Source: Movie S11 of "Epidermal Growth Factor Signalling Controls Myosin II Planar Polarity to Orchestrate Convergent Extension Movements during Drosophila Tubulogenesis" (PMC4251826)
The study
The authors film the embryonic Malpighian (renal) tubules of Drosophila, single-layered epithelial tubes that become longer and narrower during mid-embryogenesis without cell division. They study how the cells behave and test what EGF signalling and Myosin II do in this process.

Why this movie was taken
It is the control for two-colour live imaging of Myosin II and cell outlines. It shows an anterior tubule in a living stage 14 control embryo, anterior to the left and dorsal at the top. Left panel: cell membranes (GAP43::GFP, driven in tubule cells by ctB-Gal4). Middle panel: Myosin II (Sqh::mCherry, tagged regulatory light chain under its own sqh promoter, so not limited to the tubule). Right panel: merge, membranes magenta, Myosin II green. Confocal imaging; the methods describe basal-most 2–4 µm z-sections taken every 8–15 s. The printed clock runs from 00:00 to 10:00 min over 51 frames, about 12 s apart. Scale bar 5 µm. The distal-proximal direction is not marked in the frames.

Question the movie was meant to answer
Where is Myosin II in control tubule cells relative to the cell outlines, and does its distribution or the cell shape change over time?

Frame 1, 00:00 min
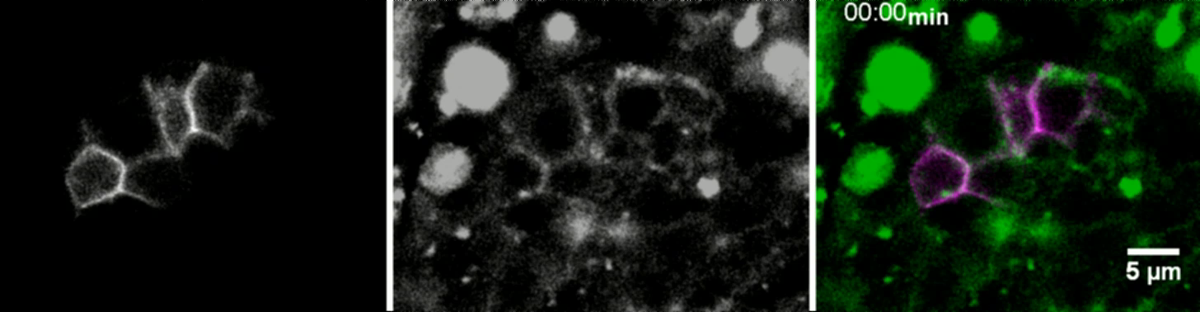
The embryonic Malpighian tubule is a single-layered epithelial tube, with its apical surface facing the lumen and its basal surface facing the body cavity. It lengthens without division, which requires its cells to exchange neighbours so that fewer encircle the lumen and more line up along it. Myosin II, pulling on cortical actin, is a candidate to drive this. In other work, EGF ligand comes from the distal tip of the tubule, so it could tell cells which way the axis runs. This control asks where Myosin II sits near the basal side of the cells, and whether it and cell shape change within minutes.

At the start, GAP43::GFP outlines only a few cells, probably because ctB-Gal4 expression is uneven or the curved tube leaves the optical section. One cell is a compact polygon; contacts between labelled neighbours are brightest, as expected where two membranes abut. Myosin II forms thin cortical outlines around darker cell interiors, with a stronger band along the dorsal edge of the most posterior labelled cell. Because Sqh::mCherry is not tubule-specific, that band could include adjacent tissue. The large saturated bodies lie outside the labelled cells and are possibly haemocytes loaded with mCherry-containing debris. A single frame cannot show pulsing, and the unmarked tubule axis prevents assigning polarity.

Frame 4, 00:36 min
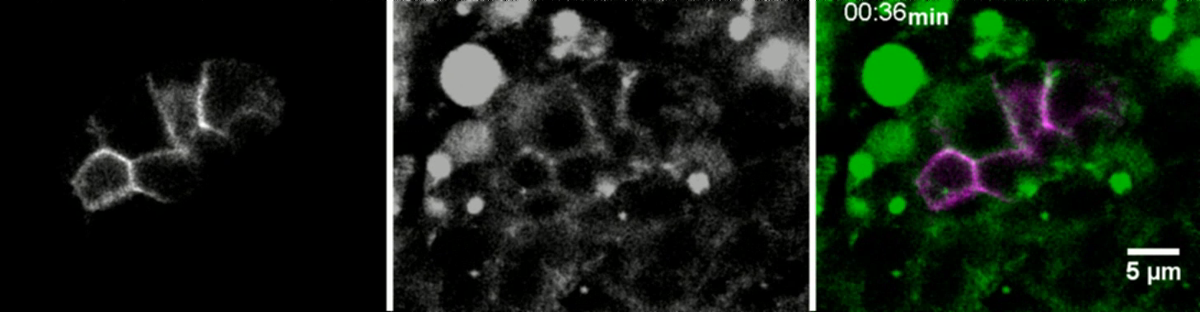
Myosin II is redistributing within tens of seconds while the labelled cells keep their neighbours, so no exchange has occurred yet. The strong Myosin band along the dorsal edge of the most posterior labelled cell is gone by 00:12. A short bright stretch then marks the dorsal part of that cell's contact with its anterior neighbour, and it weakens by 00:36. Local disassembly and reassembly of actomyosin could do this. However, the same cell's GAP43 outline straightens at that contact and blurs posteriorly in the same step, so tissue moving through the thin optical section is at least as likely.

More suggestive is the unlabelled cell between the compact polygon and the wedge-shaped cell: diffuse Myosin builds up on its anterior-dorsal side, away from its dark centre, probably the nucleus. This may be the start of a basal Myosin pulse, as seen in other contracting epithelia, but one rise does not establish a pulse. The compact polygon changes little. Nearby bright bodies shift and appear independently, consistent with mobile haemocytes.

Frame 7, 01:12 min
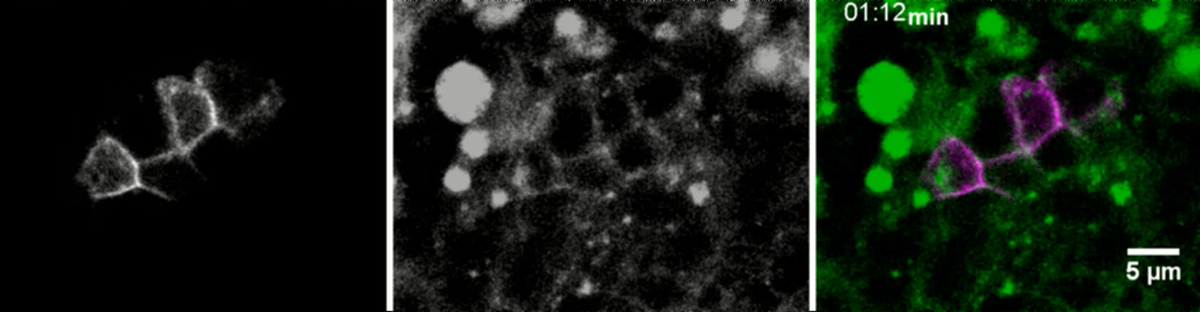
The compact polygonal cell now gives the clearest sign of a basal Myosin pulse. Its interior was dark and ringed by cortical Myosin at 00:36; a faint signal appears inside by 00:48 and condenses by 01:12 into a patch in the anterior half of its basal face, about a third of the way back from its anterior edge. As this happens its dorsal side draws into a point and GAP43 haze fills its interior, but the outlined area barely changes (about 18 to 17 µm²). Actomyosin assembling on the basal cortex could pull the outline in this way, but haze inside the outline also suggests that the section now grazes the basal membrane, which would reveal Myosin already there. Only later relaxation or repetition would separate these.

The wedge-shaped cell closes dorsally and its posterior contact bends while Myosin there fades, so bright Myosin at that contact is not sustained. All labelled contacts persist, without neighbour exchange.

The diffuse Myosin I assigned to the unlabelled cell merges with a neighbouring rounded body and never clears, so it may belong to a haemocyte and is weaker evidence for a pulse.

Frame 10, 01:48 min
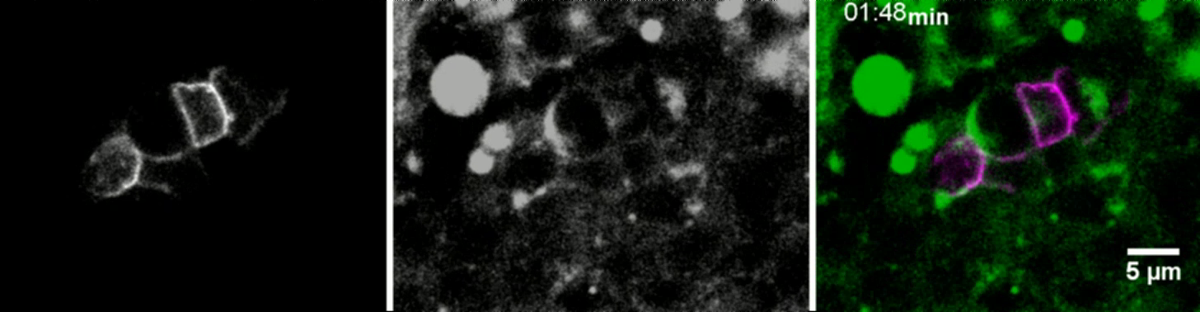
Myosin II has assembled into an asymmetric crescent at the anterior edge of the unlabelled cell between the compact polygon and the wedge-shaped cell. A patch gathers there by 01:24, then lengthens and sharpens along the dark interior through 01:48, while the rest of that cell's edge stays weak. This is probably cortical actomyosin concentrating on one side, where it could pull on that contact; the cell's ventral border bows as the crescent forms. The surrounding haze thins, so my haemocyte reading fits less well, though the adjoining unlabelled cell could own the crescent.

In the compact polygon, the anterior patch persists at 01:24 and is gone by 01:36, so it lasted well under a minute. The cell's visible width falls from nearly 6 µm at 01:00 to about 5 µm by 01:24, as a contracting basal face would. However, its anterior membrane frays and GAP43 haze persists inside, so that edge may instead be leaving the section.

A second Myosin patch grows in the faintly labelled posterior cell. Labelled contacts persist. The anterior tubule is a loop whose bend leads forward while the distal tip lies more posterior (PMC3898071). The crescent's anterior side would therefore be proximal if these cells belong to the distal limb, as in a companion control from this study, but this movie does not mark the limb.

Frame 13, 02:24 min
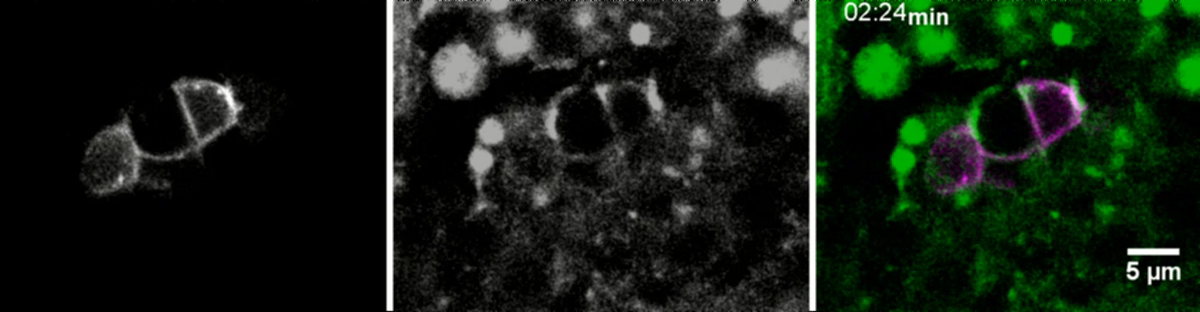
Three neighbouring cells now carry cortical Myosin II toward their anterior or anterior-dorsal sides at once. The unlabelled cell keeps its anterior crescent, though shortened, about a minute after it formed, so this is longer-lived than the compact polygon's patch. A thin Myosin rim now continues around much of the same dark interior, which favours the crescent belonging to this cell's cortex. By 02:12 Myosin also appears at the dorsal end of the contact between the wedge-shaped cell and the unlabelled cell, on the wedge's anterior side, brightening by 02:24.

The patch I placed in the faint posterior cell condenses into a band against the wedge's posterior-dorsal edge, which is the posterior cell's own anterior side, while the wedge's dorsal side rounds. A cue shared across the tissue could place Myosin on the same side of each cell, but either neighbour could own a band at a shared contact. The posterior cell's outline fades and the bright bodies change focus, so a section shift probably exposes some of these edges.

One bright body gains a ventral tail, possibly a haemocyte process. Labelled neighbours remain in contact.

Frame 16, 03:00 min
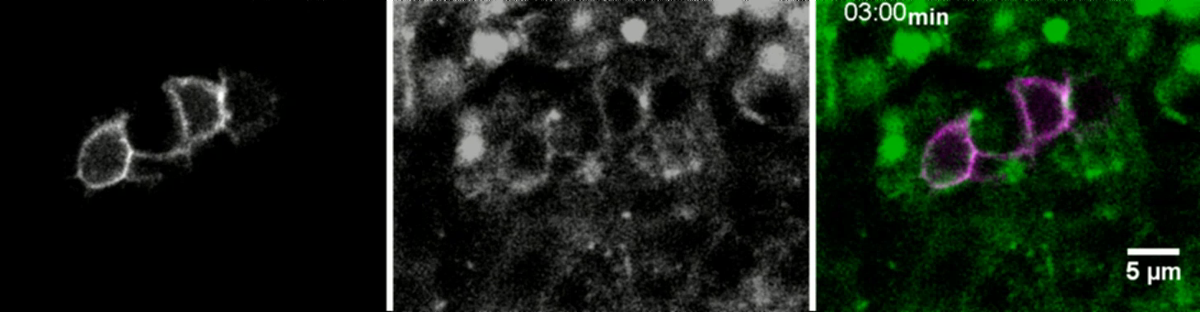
The unlabelled cell is losing its asymmetric cortical Myosin II. Its anterior crescent retracts dorsally, condensing into a short bar by 02:48 and a small spot beside the compact polygon's dorsal tip by 03:00, as if that actomyosin were disassembling from its ventral end. Myosin at the dorsal end of its contact with the wedge-shaped cell fades too, so the crescent lasted about a minute and a half. Meanwhile diffuse Myosin enters this cell's dark interior.

The compact polygon goes the other way: diffuse Myosin in its anterior and ventral interior at 02:36 gathers into a band along the ventral edge by 02:48 and is still there, thinner, at 03:00. This is probably a second accumulation in this cell, over a minute after its first patch vanished. GAP43 haze clears from inside it at the same time, leaving a crisp outline, so the section has probably moved within the cell, and a bright body under its ventral edge may add to the band. Tilting of the curved tubule could explain both opposite changes.

Myosin at the wedge's posterior contact persists until 02:48, then thins. A patch near the wedge's ventral corner rounds up by 02:48 and spreads out by 03:00. Labelled neighbours stay joined.

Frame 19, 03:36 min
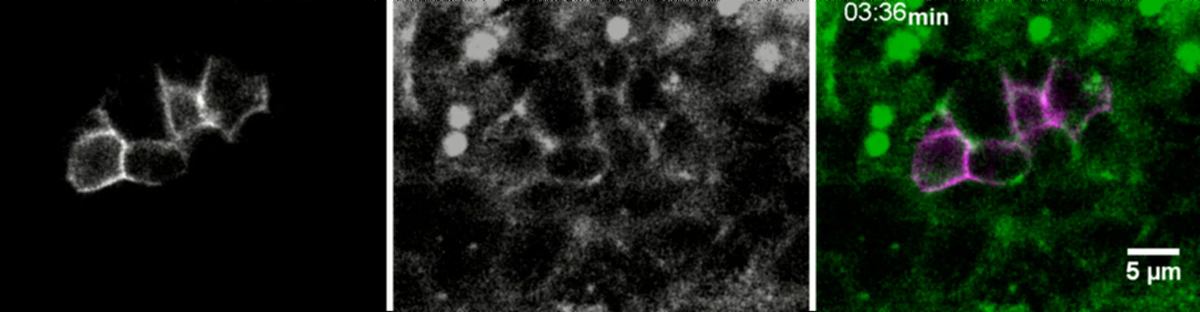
Cortical Myosin II is assembling on one side of a labelled cell that has now come into view, ventral to the unlabelled cell and between the compact polygon and the wedge. Its diffuse patch at 03:00 gathers against the ventral border by 03:12 and sharpens into a crescent by 03:24, then shortens to the posterior-ventral corner by 03:36. The patch I described near the wedge's ventral corner therefore probably belongs to this cell.

Myosin also reappears along the compact polygon's contact with the unlabelled cell at 03:12, concentrates at the three-cell junction by 03:24 and weakens, while another patch appears at the polygon's regrown dorsal spike. The unlabelled interior clears, so its diffuse Myosin was brief and the earlier crescent's loss was not lasting.

GAP43 outlines of the ventral and posterior cells emerge as haze returns inside the polygon and wedge. This tissue-wide change suggests a shift in focal depth, so the enlarged outlines need not mean expansion. No neighbour exchange is visible.

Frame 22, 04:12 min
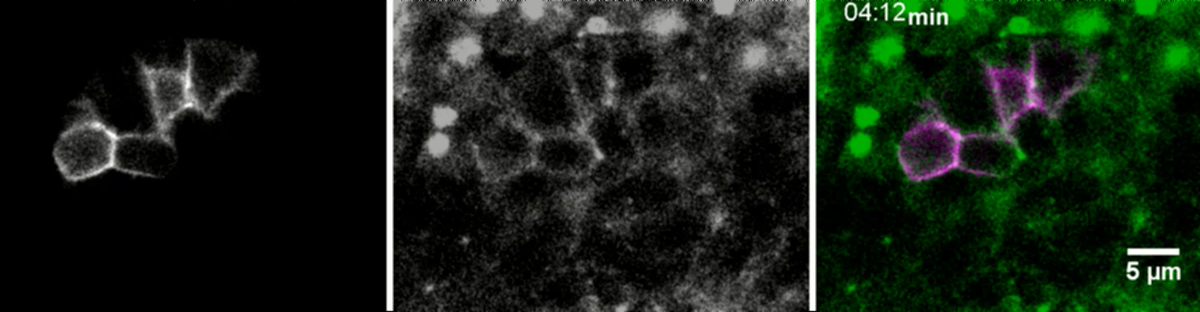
Myosin II stays concentrated at the ventral labelled cell's posterior end for at least half a minute, but it moves along the cortex. The crescent remnant at the posterior-ventral corner at 03:36 spreads up the posterior edge by 04:00, where it forms a bright fork against a small unlabelled neighbour, then narrows to a spot near that corner by 04:12. This may reflect actomyosin turning over on a favoured side of the ventral cell. Equally, the fork lies on the small neighbour's anterior side, so that cell may supply some or all of it. The ventral cell's length barely changes, so no contraction can be credited to this Myosin yet.

The compact polygon loses Myosin from its dorsal spike by 04:00 and its dorsal three-cell junction dims, while its outline stays similar. Its GAP43-bright contact with the ventral cell carries little Myosin, so Myosin enrichment does not simply follow membrane density. Thin Myosin lines run along both sides of the wedge, breaking into spots posteriorly by 04:12. The labelled cells drift anteriorly together, without neighbour exchange.

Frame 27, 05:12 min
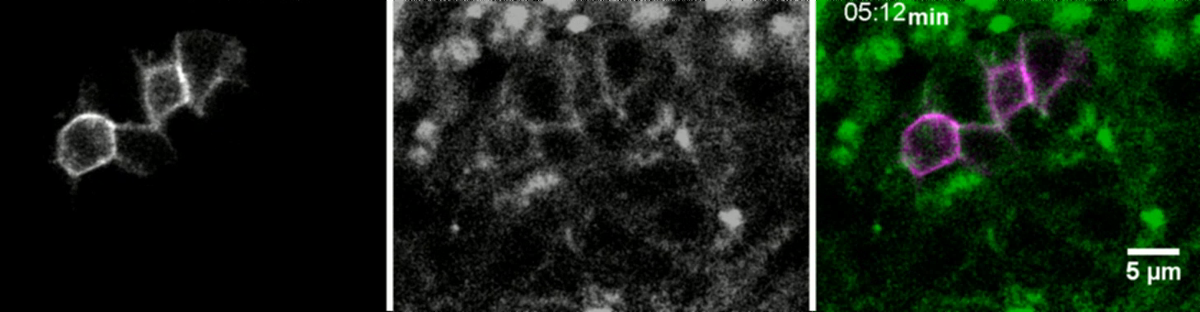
Myosin II is leaving the cortical sites it recently occupied, and here the membrane marker helps show that some of the loss is real. The ventral cell's posterior Myosin spot spreads into a faint arc by 04:24, while GAP43 still outlines that end, and is largely gone by 04:36. Its posterior and ventral outline fades only afterwards, so actomyosin disassembly probably began before the cell slipped from the section. That side was favoured for little more than a minute.

The wedge-shaped cell gathers Myosin on its posterior contact at 04:24 and loses it by 04:36, although GAP43 there stays bright. Its dorsal side bulges as the Myosin goes, then flattens again by 05:12; relaxing tension could explain the bulge, but so could a changing focal plane.

Elongated Myosin bodies sharpen ventral and posterior to the labelled cells from 05:00. Without GAP43 they could be neighbouring tissue, haemocytes or unlabelled tubule cells. Labelled neighbours remain joined.

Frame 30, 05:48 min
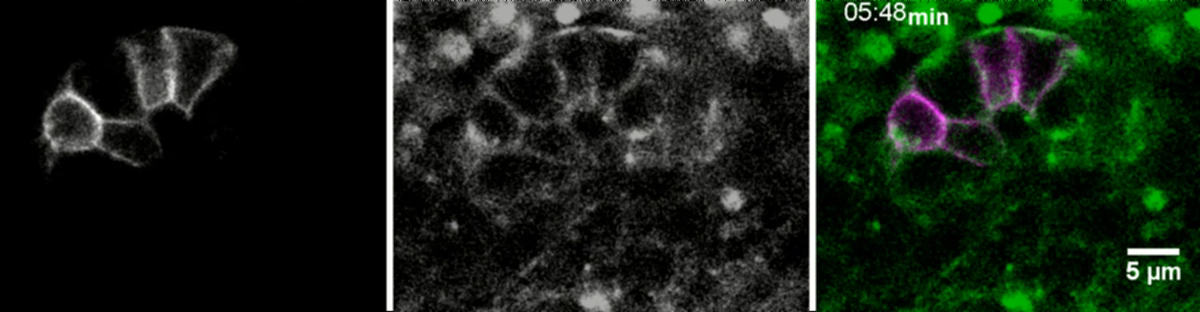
The compact polygon is again concentrating Myosin II asymmetrically, now on its anterior side. Diffuse signal in its dorsal-anterior interior at 05:24 gives way to a crescent along the anterior edge by 05:36, then a compact patch at the anterior-ventral corner by 05:48. GAP43 keeps outlining the cell, so this is probably actomyosin assembling and shifting along the basal cortex. The dorsal side peaks as the patch condenses, as it did with the anterior patch at 01:12; shared timing suggests contraction but does not prove it, and the visible area changes little (about 18 to 17 µm²).

A thin Myosin line appears on the posterior cell's dorsal edge at 05:36 and arcs over the wedge too by 05:48. Both cells now fan out, broad dorsally and narrow ventrally, so the arc may be the tubule's outer, basal cortex cut edge-on, although overlying tissue could contribute. The wedge's elongation and newly exposed dark cell interiors ventrally favour a section shift over growth. The labelled cells keep their neighbours.

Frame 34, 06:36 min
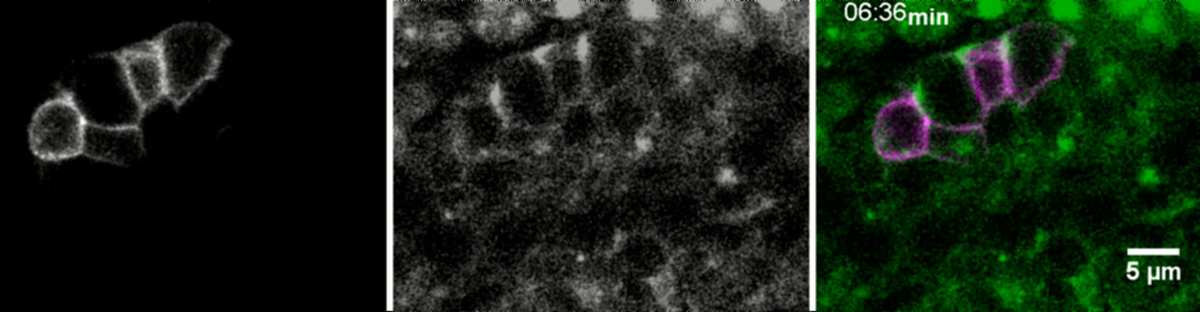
Three neighbouring cells again shift Myosin II to their anterior sides, as they did around 02:12–02:36, so the shared asymmetry recurs after about four minutes. In the unlabelled cell, diffuse dorsal-anterior Myosin condenses into a patch by 06:00, then slides along the cortex to the contact with the compact polygon by 06:36. The wedge's dorsal cap shrinks to its anterior corner, and the posterior cell's dorsal band is replaced by a strong bar at its contact with the wedge by 06:24. GAP43 marks that contact throughout, so membrane density alone cannot explain the new Myosin, though either neighbour could own it.

The arc over these cells has broken into separate segments, which supports cell cortex over a continuous overlying layer. A common planar cue could align these accumulations; in other work, EGF from the distal tip directs planar polarised Myosin II in this tubule (PMC4071413). Tilting of the section could still contribute, and the unmarked axis leaves "anterior" only provisionally proximal.

The compact polygon's Myosin instead spreads along its ventral edge and largely fades by 06:36, while its dorsal peak rounds off, as expected if tension relaxes. The unlabelled cell's Myosin arc reaches that peak, so the neighbour could have pulled it up. The labelled cells drift anteriorly without exchanging neighbours.

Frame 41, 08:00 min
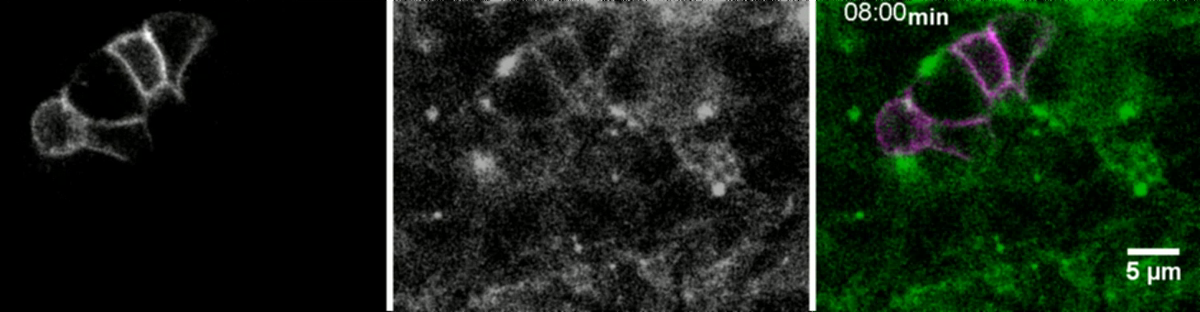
The anterior Myosin II bias first spreads to a fourth cell, then breaks down. From 06:48 the compact polygon gathers Myosin on its anterior edge, and by 07:00 that edge dents inward beneath a bright patch; by 07:24 the patch is gone and the edge bows out again. Local, reversible inward bending at the accumulation suggests that this actomyosin pulls on the membrane, although pressure from a neighbouring cell could also indent it.

The bar at the contact between wedge and posterior cell weakens by 07:12 and is gone by 07:36, although GAP43 still marks that contact brightly, so actomyosin has probably disassembled there. The wedge's anterior corner shrinks to a spot. In the unlabelled cell, Myosin lies along the contact with the polygon until 07:12. At 07:24 it splits into a streak up the cell's free edge and a second patch by the polygon's dorsal tip; the free-edge patch then enlarges through 08:00 while the other dwindles. Actomyosin may be assembling anew or flowing along the cortex; these intervals cannot separate the two.

A small Myosin spot returns to the ventral cell's posterior end from 07:00 to 07:24, where it gathered earlier. Haze fills the polygon by 08:00, so the section shifts. Labelled neighbours stay joined. Farther posterior, a thin Myosin-bearing strand gives way to a mesh-like body, possibly a vacuolated haemocyte.

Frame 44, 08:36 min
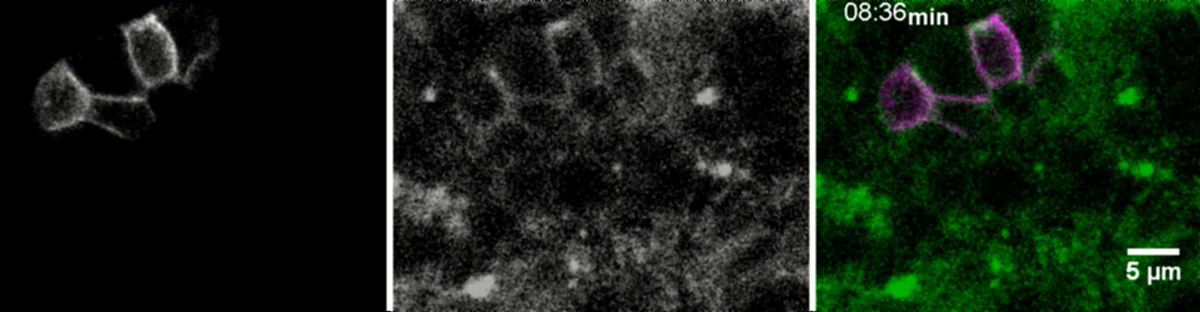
The unlabelled cell loses its asymmetric Myosin II, while its labelled neighbours gather Myosin at their dorsal ends. Its patch flattens into a thin dorsal-anterior band by 08:12, when a fine Myosin rim surrounds the whole cell, and is gone by 08:24. Actomyosin has probably disassembled or spread along the cortex, although this free edge lacks GAP43 to exclude a section shift.

As that patch disappears, Myosin brightens at the wedge's dorsal-anterior edge and stays as a short band through 08:36; the wedge narrows and rounds. The compact polygon gains Myosin along the dorsal end of its contact with the unlabelled cell by 08:36, as its dorsal side draws into a broad peak, a shape change that again accompanies local Myosin. The cells drift dorsally and the posterior outline breaks up, so tilting may contribute. A Myosin patch beneath the polygon shrinks against its edge and vanishes by 08:24.

Labelled contacts persist, without neighbour exchange. The mesh-like body condenses into an elongated form, compatible with a haemocyte changing shape or focus.

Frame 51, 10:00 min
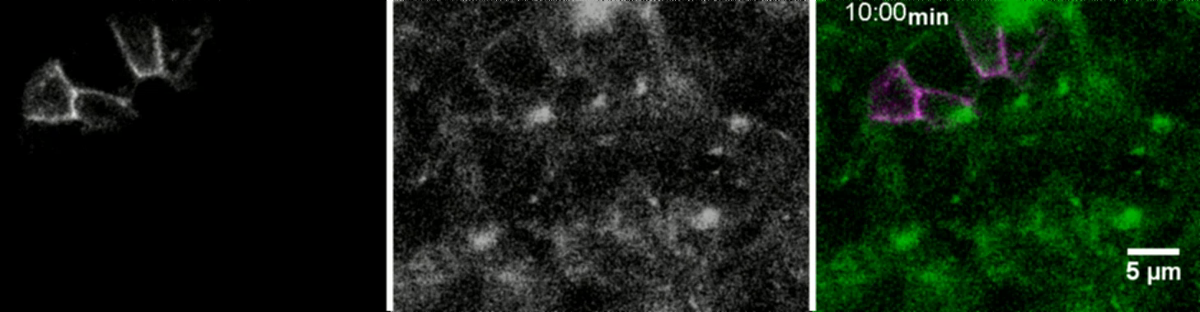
The compact polygon and the unlabelled cell reload Myosin II at their shared contact, then lose it. The polygon's dorsal accumulation extends down this contact by 09:00 and along the unlabelled cell's ventral border by 09:12, while the wedge's dorsal band fades. The polygon also gathers a small anterior-ventral patch at 08:48–09:00, the side it used before. By 09:36 only a faint Myosin rim surrounds the broadened unlabelled cell. Transient actomyosin assembly could produce this sequence, but the polygon's haze clears and the wedge's dorsal border disappears, so the section has shifted too.

Myosin then enlarges at the ventral cell's posterior end through 10:00. This is near its earlier favoured site, although similar bodies nearby could be haemocytes.

The ventral cell's dorsal border, which had reached the wedge's ventral corner, comes away from it by 09:36, and the gap widens to nearly 2 µm by 10:00. The unlabelled cell would then meet the small unlabelled neighbour across the gap, as in the start of a neighbour exchange. Tilting could also hide the junction, and those two cells carry no membrane label, so exchange remains unproven.

Overall, Myosin in this control forms transient, asymmetric accumulations along the cortex and on the basal face, often lasting about a minute and recurring on the anterior side of several cells; shape changes sometimes accompany them, but causation remains unproven.

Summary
The Malpighian tubule is an epithelial tube that lengthens without division as its cells exchange neighbours. Actomyosin assembling near the basal cortex could supply the pulling force. In this control, Myosin II repeatedly gathered and cleared within cells while thin cortical outlines came and went. The compact polygon formed a patch in the anterior half of its basal face at 01:12, gone by 01:36, when an anterior crescent was forming in the unlabelled cell; that crescent lasted about a minute and a half. By 02:12–02:36 three neighbours (the unlabelled, wedge and posterior cells) carried Myosin on their anterior sides. Myosin gathered at the ventral cell's ventral and then posterior border from 03:24 to about 04:24. The polygon gained an anterior crescent at 05:36, the three-neighbour bias returned by 06:36, and the polygon joined it at 07:00, when its anterior edge dented inward. That bias broke down by 08:00, and the polygon and unlabelled cell reloaded their shared contact around 09:00. Labelled neighbours mostly stayed joined; the ventral cell's border came away from the wedge from about 09:36, but exchange was not established. The tissue drifted and probably changed focal depth throughout.

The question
The movie answers partly. Near the basal surface, Myosin II lies mainly along cell edges, as weak rims with stronger crescents, bars and junctional spots, and sometimes as a patch on the basal face (01:12). It is uneven around single cells (01:48, 05:36, 06:36) and changes within tens of seconds, with accumulations often lasting about a minute. Anterior or anterior-dorsal enrichment recurs in at least four cells. The Myosin at the ventral cell's posterior end (03:36–04:12, 07:00–07:24) is an exception, unless it belongs to the anterior side of the cell behind. The movie marks no axis, but the anterior tubule's bend leads forward while the distal tip lies more posterior (PMC3898071), so anterior is probably proximal if these cells lie in the distal limb. Outlines also change, sometimes alongside Myosin (01:24, 05:48, 07:00), but focal shifts, clearest around 03:00–03:36 and 09:36, prevent firmly attributing those changes to contraction.

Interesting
First, three neighbours shared an anterior Myosin bias twice, at about 02:24 and 06:36, and a companion control shows similar anterior crescents. A tissue-wide cue, such as EGF from the distal tip (PMC4071413), might align them, or exposed outer edges might look bright. I have moderate confidence; marking the tip cell and scoring crescent direction in many cells, with and without EGF signalling, would test it.

Second, Myosin seemed to move along the cortex, as in the ventral cell from 03:36 to 04:12 and the unlabelled cell at 06:00–06:36. Actomyosin could flow or reassemble beside a fading site. I am moderately confident that the position changed, but not of the mechanism; faster volumetric imaging, with photoconvertible Myosin to track existing molecules, would separate them.

Third, the compact polygon loaded Myosin repeatedly, near 01:12, 02:48, 05:36, 07:00 and 09:00, mostly in its anterior half. Its width fell from nearly 6 to about 5 µm with the first, and its anterior edge dented with the fourth. Repeated pulses might deform cells without immediate exchange. Confidence is moderate for the repetition but low for contraction because focus shifted; three-dimensional segmentation, correlation with Myosin, laser ablation and acute Myosin inhibition would test causation.

